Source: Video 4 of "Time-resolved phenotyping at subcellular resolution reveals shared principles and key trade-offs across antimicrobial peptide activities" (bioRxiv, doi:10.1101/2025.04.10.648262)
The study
The authors film single Escherichia coli cells before and after adding antimicrobial peptides, to follow growth, membrane integrity and the cell interior over time.

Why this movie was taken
It is the example cell for the peptide PR-39 (2X MIC), added about 18 min into imaging; the red dashed line in the plots probably marks this. The cell (strain CJW7753) is fixed to glass in a microwell at 37°C. Top row, left to right: phase contrast; RplA-GFP (ribosomes, purple to yellow); HupA-mCherry (DNA, i.e. the nucleoid, purple to pale yellow); mTagBFP2 (free cytoplasmic protein, cyan, used to check the cell envelope). The yellow outline is probably the computed cell edge. Bottom row, plotted over time: cell length; SCF (pixel correlation of ribosome and DNA signals: positive means overlapping, negative means separated); NC ratio (nucleoid length divided by cell length); mean mTagBFP2 signal. One frame per minute, clock in h:min, 00:14 to 01:29. White scale bar, length not given.

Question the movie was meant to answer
Do growth, ribosome and DNA distribution, and cytoplasmic protein signal change after PR-39 is added, and if so when?

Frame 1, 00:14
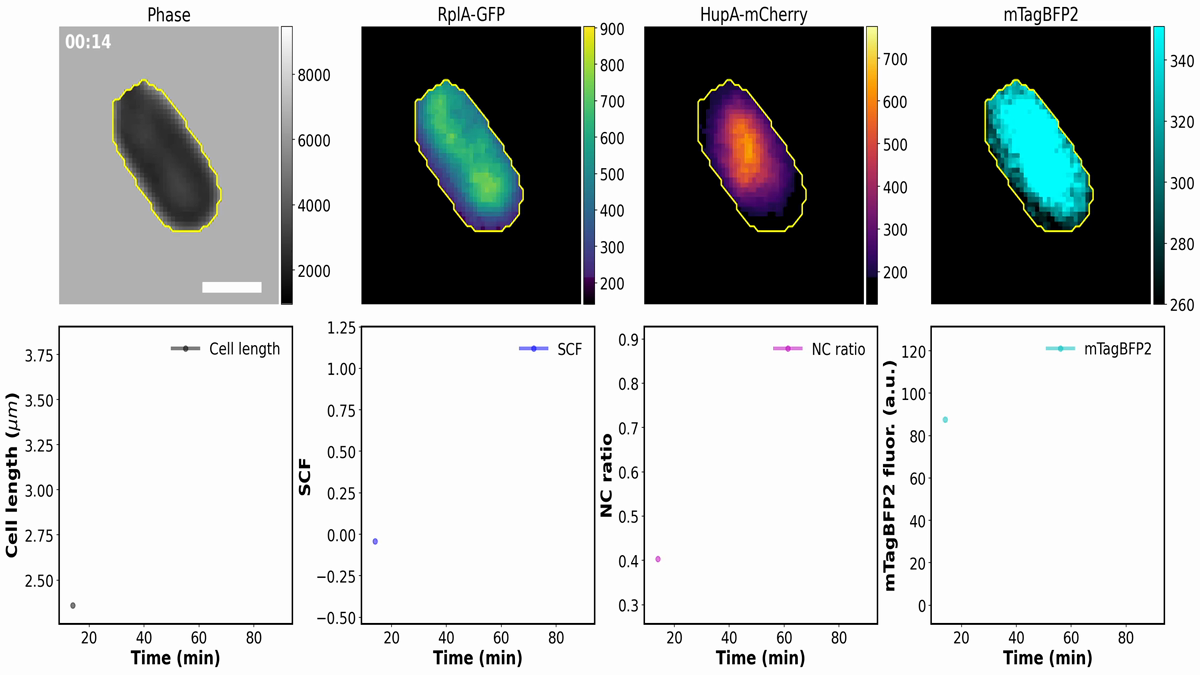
This is a single E. coli cell before treatment, with the cytoplasm organised around its chromosome and no compartment membranes inside. In growing E. coli, mRNAs loaded with ribosomes form polysomes, which are largely excluded from the DNA meshwork and gather toward the poles and around the nucleoid, while free subunits can penetrate it. The ribosome map therefore reports indirectly on translation. PR-39 is a proline-rich peptide; in other work, peptides of this class are carried across the inner membrane, largely by SbmA, and bind ribosomes to block protein synthesis, although PR-39 may also affect membranes. The experiment can separate these routes: loss of mTagBFP2 would point to a leaking envelope, whereas stalled growth and rearranged ribosomes and DNA with mTagBFP2 retained would point inside.

At 14 min, about 4 min before the peptide, the cell is short (about 2.36 µm), with no visible constriction. HupA-mCherry marks one compact, undivided nucleoid near mid-cell, spanning about 40% of the length. RplA-GFP is richest toward the two ends of the nucleoid but continues alongside it, so separation is only slight (SCF about −0.04). mTagBFP2 fills the cytoplasm at about 87 units, consistent with an intact envelope. Whether the cell is elongating cannot be told from one time point.

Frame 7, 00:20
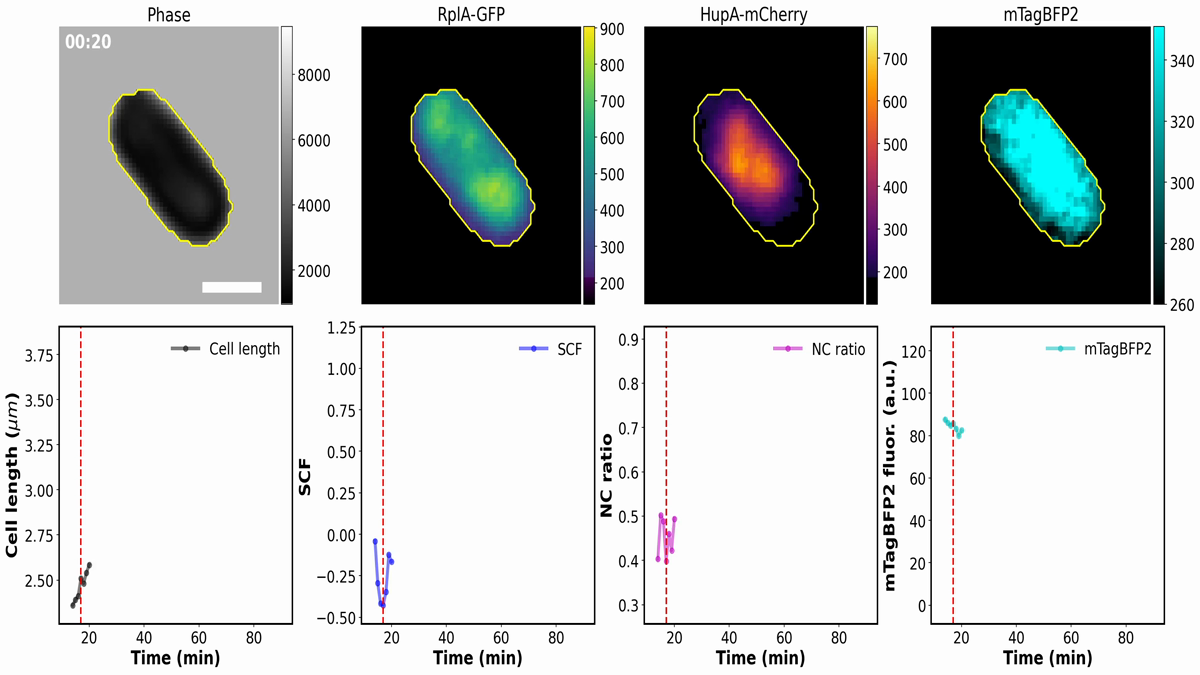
The cell is growing and its envelope still holds, so PR-39, present for only about 2–3 min, has not yet had a clear effect. Length rises from 2.36 to about 2.58 µm in 6 min, a pace that would double it in roughly 45–50 min, and it continues past the dashed line. Any peptide that has entered has therefore not stopped elongation. Cell-wall growth could also outlast a block in translation for a while.

Before treatment, ribosomes and DNA became better separated (SCF near −0.42), with RplA-GFP gathered toward both ends of the nucleoid, as expected for active polysomes. After addition SCF climbs to about −0.15. This could be early polysome loss, but the untreated cell swung just as far. The nucleoid core looks broader, faintly two-lobed, yet the NC ratio only fluctuates between 0.40 and 0.50. mTagBFP2 slips from 87 to about 82, a decline that began before the peptide and fits dilution or bleaching better than leakage. The darker phase image may reflect the liquid addition.

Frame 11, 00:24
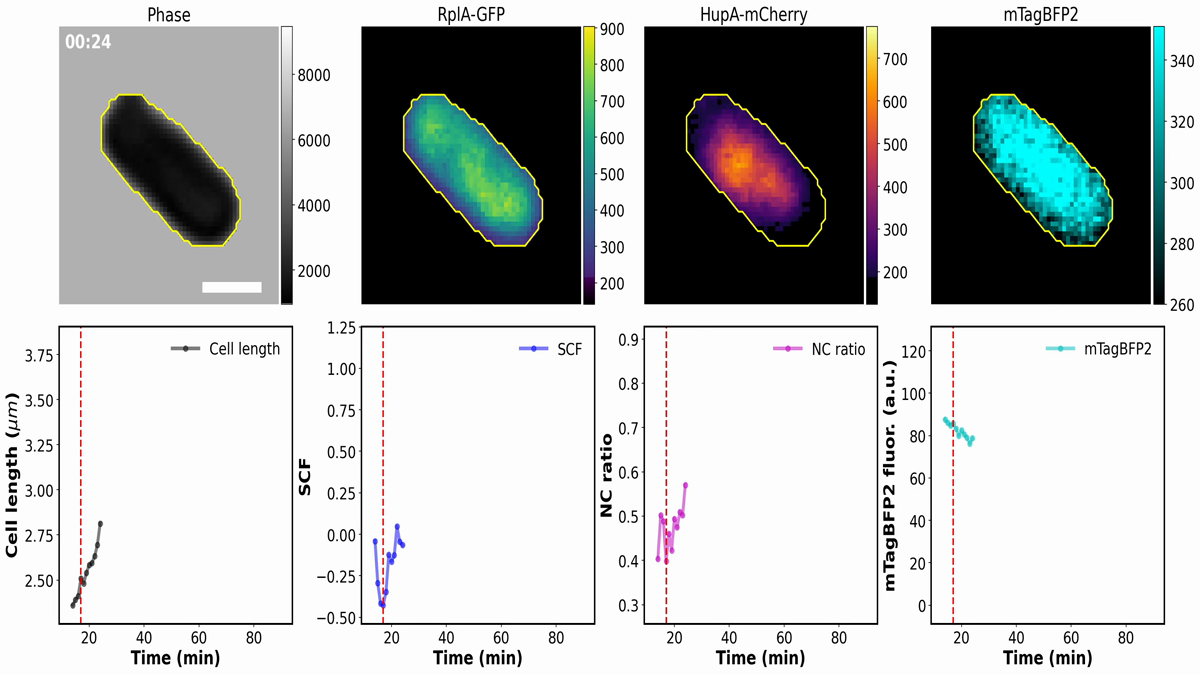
The ribosomes are starting to lose their separation from the DNA while the cell keeps growing, perhaps the first sign of PR-39 acting inside. The change is one-sided so far: RplA-GFP now runs continuously from mid-cell to one end, covering the weaker part of the nucleoid, but still dips where HupA-mCherry is strongest. SCF stays near zero (about −0.06, briefly +0.05) instead of returning to −0.42. Many proline-rich peptides stall ribosomes at start codons (PMC13233979), so elongating ribosomes run off and polysomes shrink into particles that can enter the DNA meshwork. That would fit here but is unproven: the untreated cell began at a similar SCF, and ribosomes gathering beside a splitting nucleoid would look much the same.

The nucleoid is also lengthening faster than the cell: its HupA-mCherry core is more drawn out, with a second, weaker lobe, and the NC ratio reaches about 0.57, its highest yet. It may be loosening as polysome crowding falls, but ordinary replication and segregation could do the same, and the last rise is one point. Length reaches about 2.81 µm. mTagBFP2 drifts to about 79 as the cell enlarges, so the envelope still retains protein.

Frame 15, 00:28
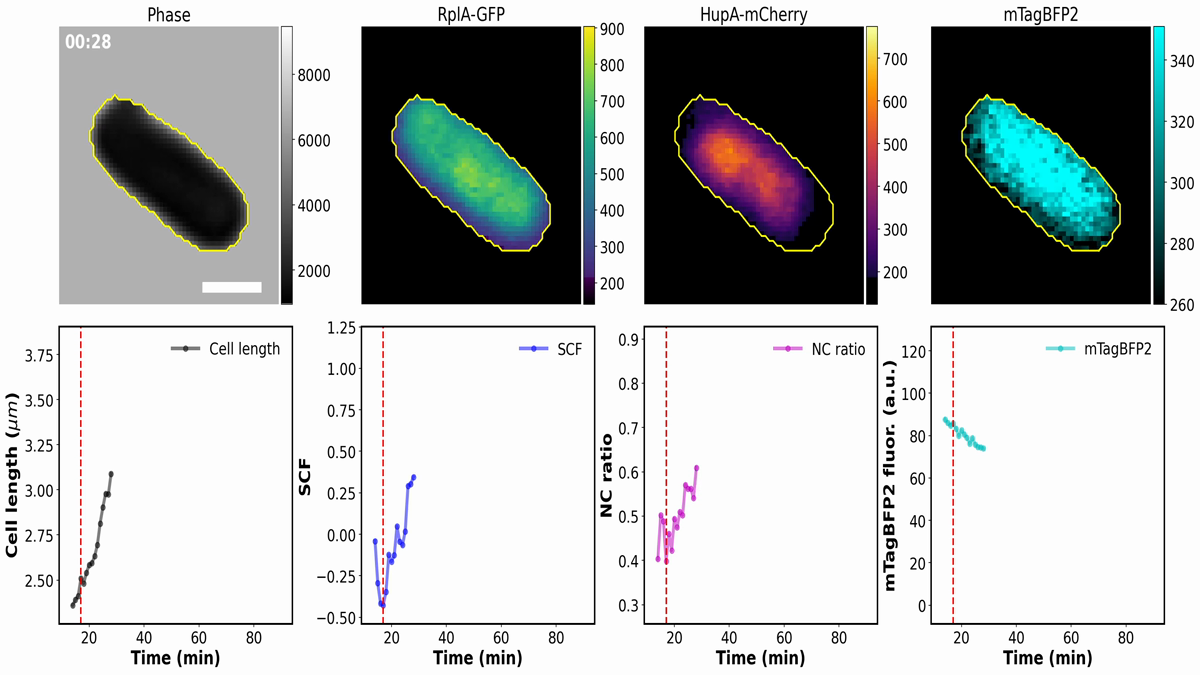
The ribosomes have now moved from separation into overlap with the DNA, which strengthens the case that PR-39 is acting inside the cell about 10 min after addition. SCF jumps from near zero to about +0.29 between 25 and 26 min and reaches +0.34, well above anything before treatment. The highest RplA-GFP lies at mid-cell, in the shallow dip between two connected HupA-mCherry lobes. Polysomes gathering within a dividing nucleoid are normal in growing E. coli (PMC12187137), but in the companion cecropin movie the cell with that pattern kept SCF below about −0.1 before peptide. Entry of smaller ribosomal particles into the DNA as polysomes run down is therefore probable. Another possibility is the peptide's own charge: the cationic peptide LL-37 also mixes DNA and ribosomes, perhaps by weakening their repulsion (PMC6338858).

The nucleoid keeps stretching, with the NC ratio near 0.56, then touching 0.61; segregation could account for its lobes.

Growth has not weakened: length goes from 2.81 to 3.09 µm, and cell area expands about 2% per minute, close to its pace before addition. mTagBFP2 eases only to about 74, while mean signal times area rises slightly, so enlargement accounts for the dimming and there is no sign of gross leakage.

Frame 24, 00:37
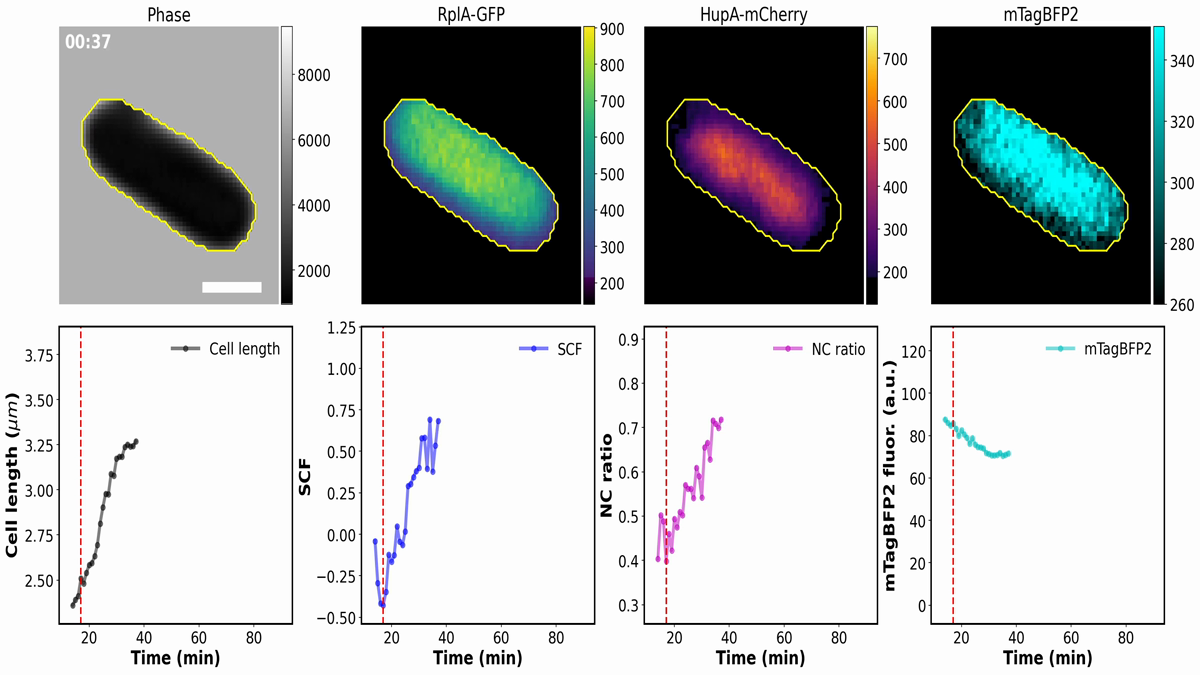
PR-39's effect now reaches growth: elongation slows sharply after the ribosomes had already started mixing with the DNA. The cell gains about 0.09 µm by 30 min, then only about 0.09 µm more by 37 min, reaching 3.27 µm; area growth falls from about 2% to 0.8% per minute, a progressive slowing and not yet an arrest. This order fits a translation block whose effect on growth is delayed, probably because existing enzymes and precursors sustain wall synthesis until they run short.

RplA-GFP now forms a broad dome along the nucleoid, and SCF swings between about 0.4 and 0.7, as expected if polysomes have largely run down. The nucleoid keeps lengthening after cell growth slows, with the NC ratio levelling near 0.71. HupA-mCherry stays continuous with only a shallow central dip, favouring decompaction over completed segregation. Rifampicin, which depletes polysomes, likewise mixes ribosomes with DNA and expands the nucleoid over 20-30 min (PMC4488752), so the timing is plausible.

Mean mTagBFP2 stops falling near 71 as growth slows, while mean signal times area is about 15% above its value at addition. The earlier decline was therefore dilution, and gross leakage is unlikely.

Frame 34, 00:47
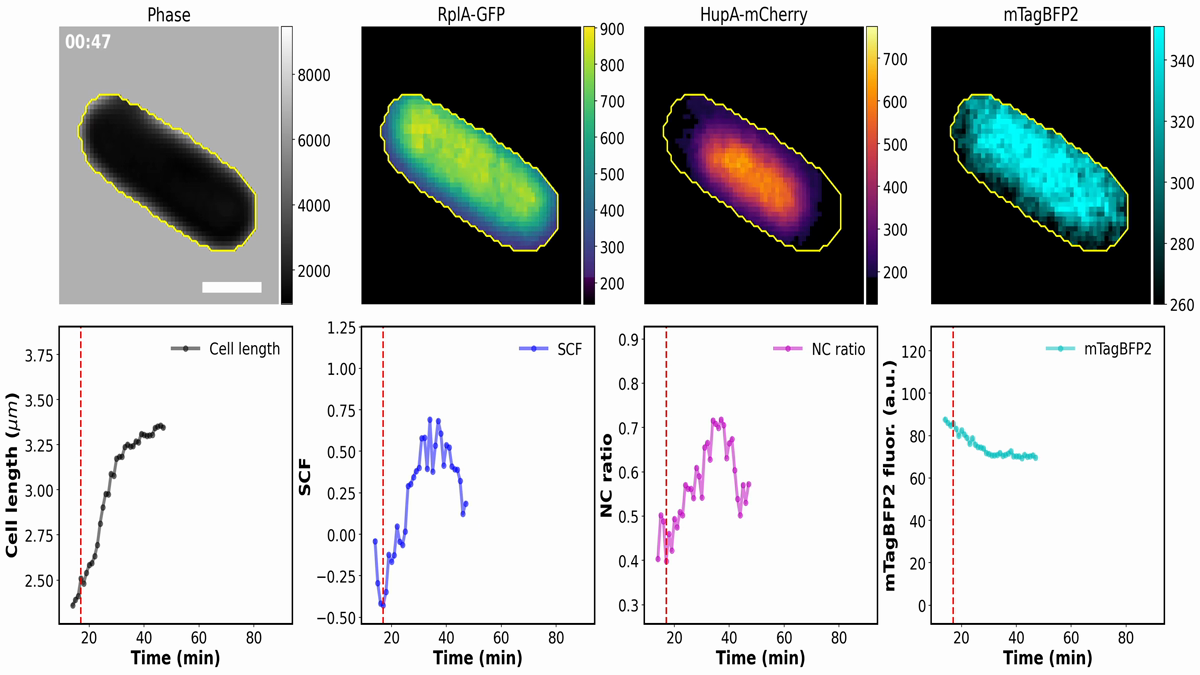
The nucleoid now reverses course and compacts, while growth dwindles toward arrest. HupA-mCherry draws in from both ends into a shorter, more intense mid-cell mass, and the NC ratio falls from about 0.71 to 0.50 by 44 min, then hovers near 0.55. The two lobes remain faintly visible to about 44 min and blend by 47, which argues against completed segregation. The cause is open. Loss of transertion, the coupled transcription, translation and membrane insertion that tethers DNA outward, contracts the nucleoid within about 3 min of chloramphenicol or rifampicin (PMC4488752), much sooner than the 23 min or so seen here. Chloramphenicol's later, stronger compaction occurs with polysomes preserved, so it is an imperfect parallel. Accumulating cationic peptide might also condense the DNA; that is a guess.

Ribosomes and DNA consequently overlap less: SCF is still about 0.39 when the NC ratio reaches 0.50, and falls to 0.18 only afterwards. RplA-GFP still spans much of the cell, so the nucleoid's retreat probably accounts for much of the drop. Simple polysome loss cannot explain the whole sequence. Some polysome recovery is possible, but the cell gains only about 0.08 µm in 10 min. mTagBFP2 stays near 70, so gross leakage remains unlikely.

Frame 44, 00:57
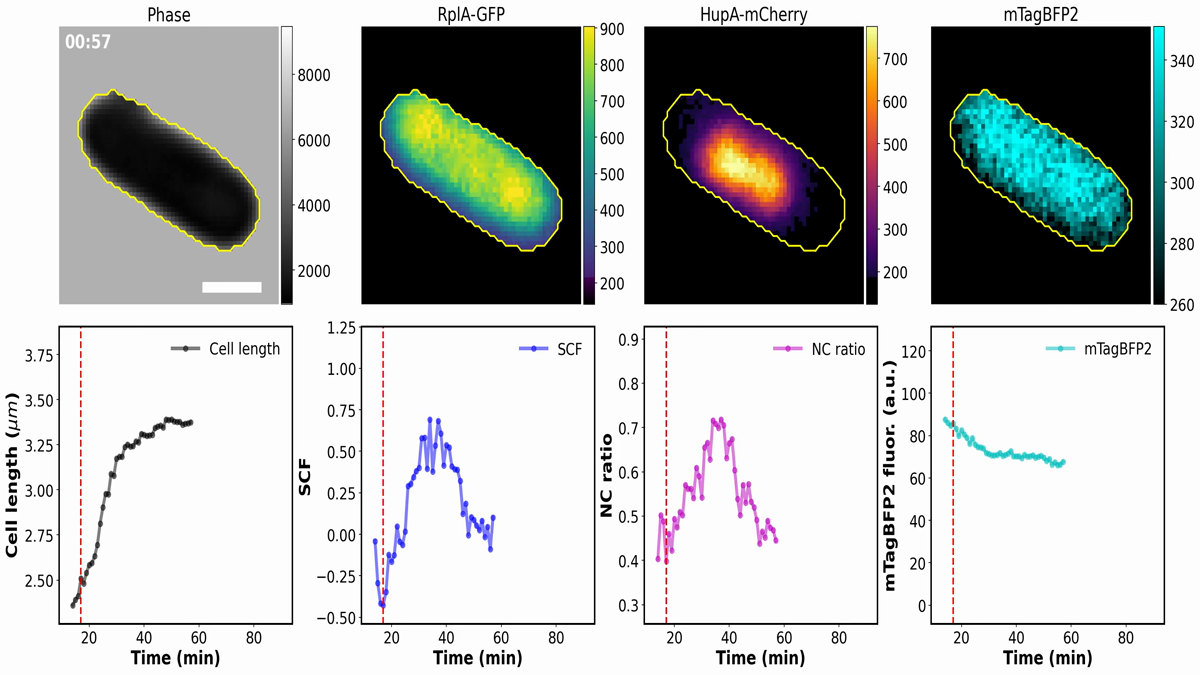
Elongation has now stopped and the nucleoid has condensed further, so PR-39 has left the cell arrested without gross lysis. Length peaks near 3.39 µm around 49 min, then stays flat. The NC ratio falls to about 0.44 by 51 min and then fluctuates near 0.45. That matches its pre-treatment level, but in a longer cell: the nucleoid is about 1.5 µm, down from about 2.3 µm at its peak. HupA-mCherry brightens in the core much more than in total over the cell, fitting denser packing, with a smaller gain in signal, perhaps from late mCherry maturation.

SCF settles around zero as RplA-GFP becomes richest beyond the nucleoid's two ends while still crossing mid-cell. Denser DNA probably leaves less room for ribosomal particles; without growth, this partial separation is weak evidence for restored polysomes.

mTagBFP2 slips from about 70 to 67. Cell area still rises about 2% early in this interval, so dilution covers part of the loss; bleaching no longer matched by new protein, turnover or a very slow leak could supply the rest.

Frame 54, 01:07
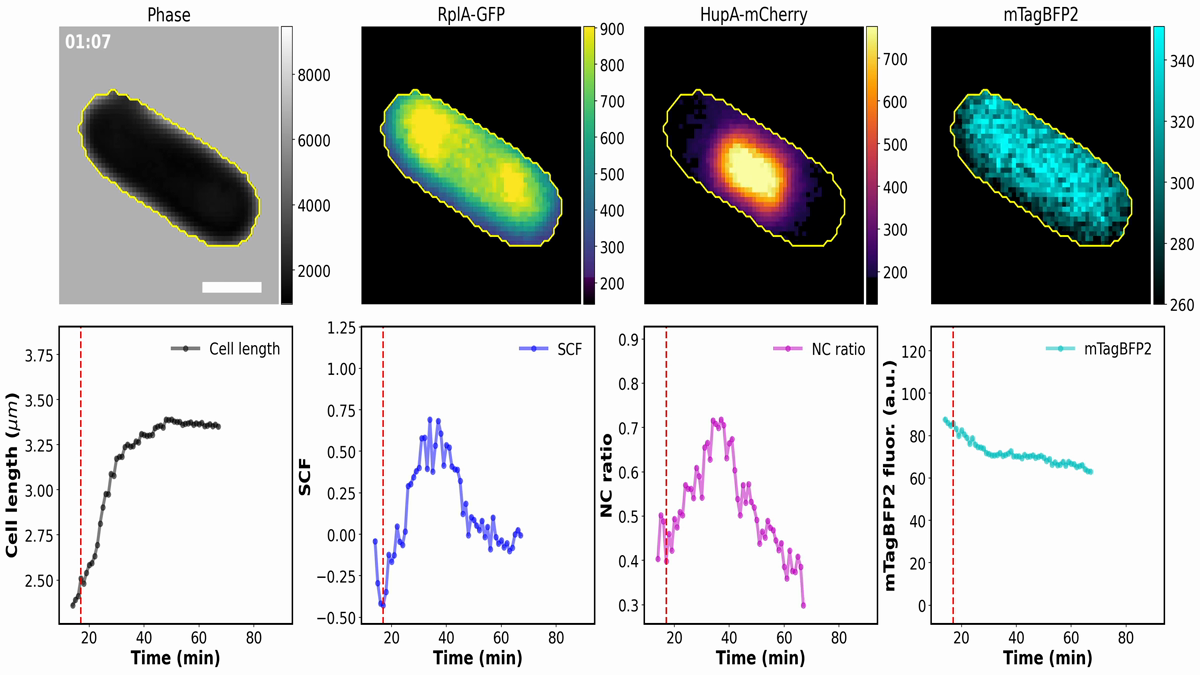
The arrested cell keeps compacting its chromosome, so PR-39's effects continue to develop inside without gross lysis. HupA-mCherry draws into a shorter, more intense mid-cell mass as the NC ratio falls from about 0.45 to 0.36–0.42. The final drop to 0.30 is a single point. At roughly 1.3 µm, the nucleoid is little longer than before treatment, yet much brighter, although its core now reaches the top of the display range, which hides any finer structure. DNA supercoiling and macromolecular crowding could pack it inward once outward tethers and penetrating ribosomal particles no longer hold it open, and bound cationic peptide might contribute; the movie separates none of these. HupA maturation could add to the brightness.

RplA-GFP strengthens beyond both nucleoid ends, unequally, but still crosses mid-cell. SCF dips to about −0.10, then returns to zero, so ribosomes have not regained their strongest pre-treatment separation. Exclusion by denser DNA remains sufficient to explain this.

Length stays near 3.36 µm, with no regrowth, and area is constant. mTagBFP2 drifts from about 67 to 63, so dilution no longer contributes; bleaching not offset by new or maturing protein could explain this, but a slow leak remains possible.

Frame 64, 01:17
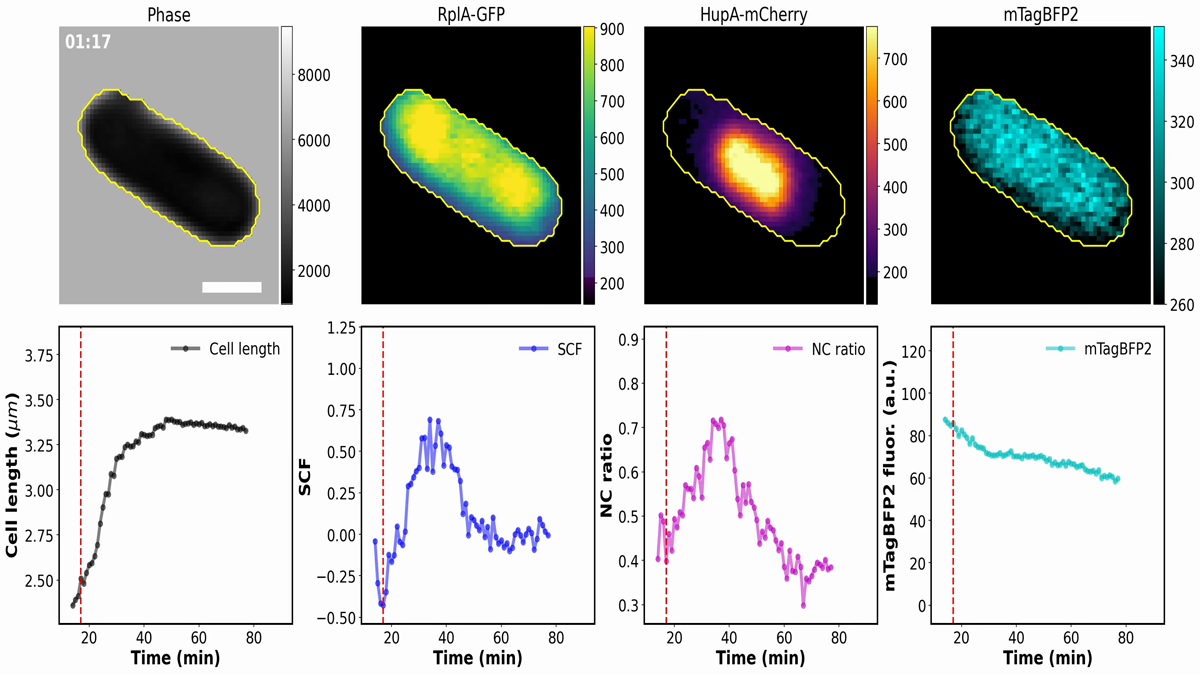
The cell has settled into a stable arrested state about an hour after PR-39 was added, with chromosome compaction apparently near its limit. The NC ratio recovers from the isolated 0.30 point to about 0.35, then levels near 0.38-0.40, so that low point was probably a measurement fluctuation. HupA-mCherry remains one dense mid-cell mass with no division into two nucleoids.

RplA-GFP remains richest beyond both nucleoid ends, where it is at the top of the display range, and rises slightly across mid-cell; SCF only fluctuates between about −0.1 and +0.1. Ribosomal particles therefore still mix partly with the DNA, giving no clear sign of renewed translation. The slow RplA-GFP brightening need not mean new synthesis: in the companion cecropin movie, RplA-GFP and HupA-mCherry also brighten after the cell has lost its free cytoplasmic protein, so fluorophore maturation or a changed interior is at least as likely.

Length eases from about 3.36 to 3.33 µm while cell area holds constant, so this is within outline error and shows no shrinkage. mTagBFP2 declines gradually from about 63 to 59, without the sudden drop expected from a major envelope breach. Bleaching or turnover remains plausible, and a slow leak cannot be excluded.

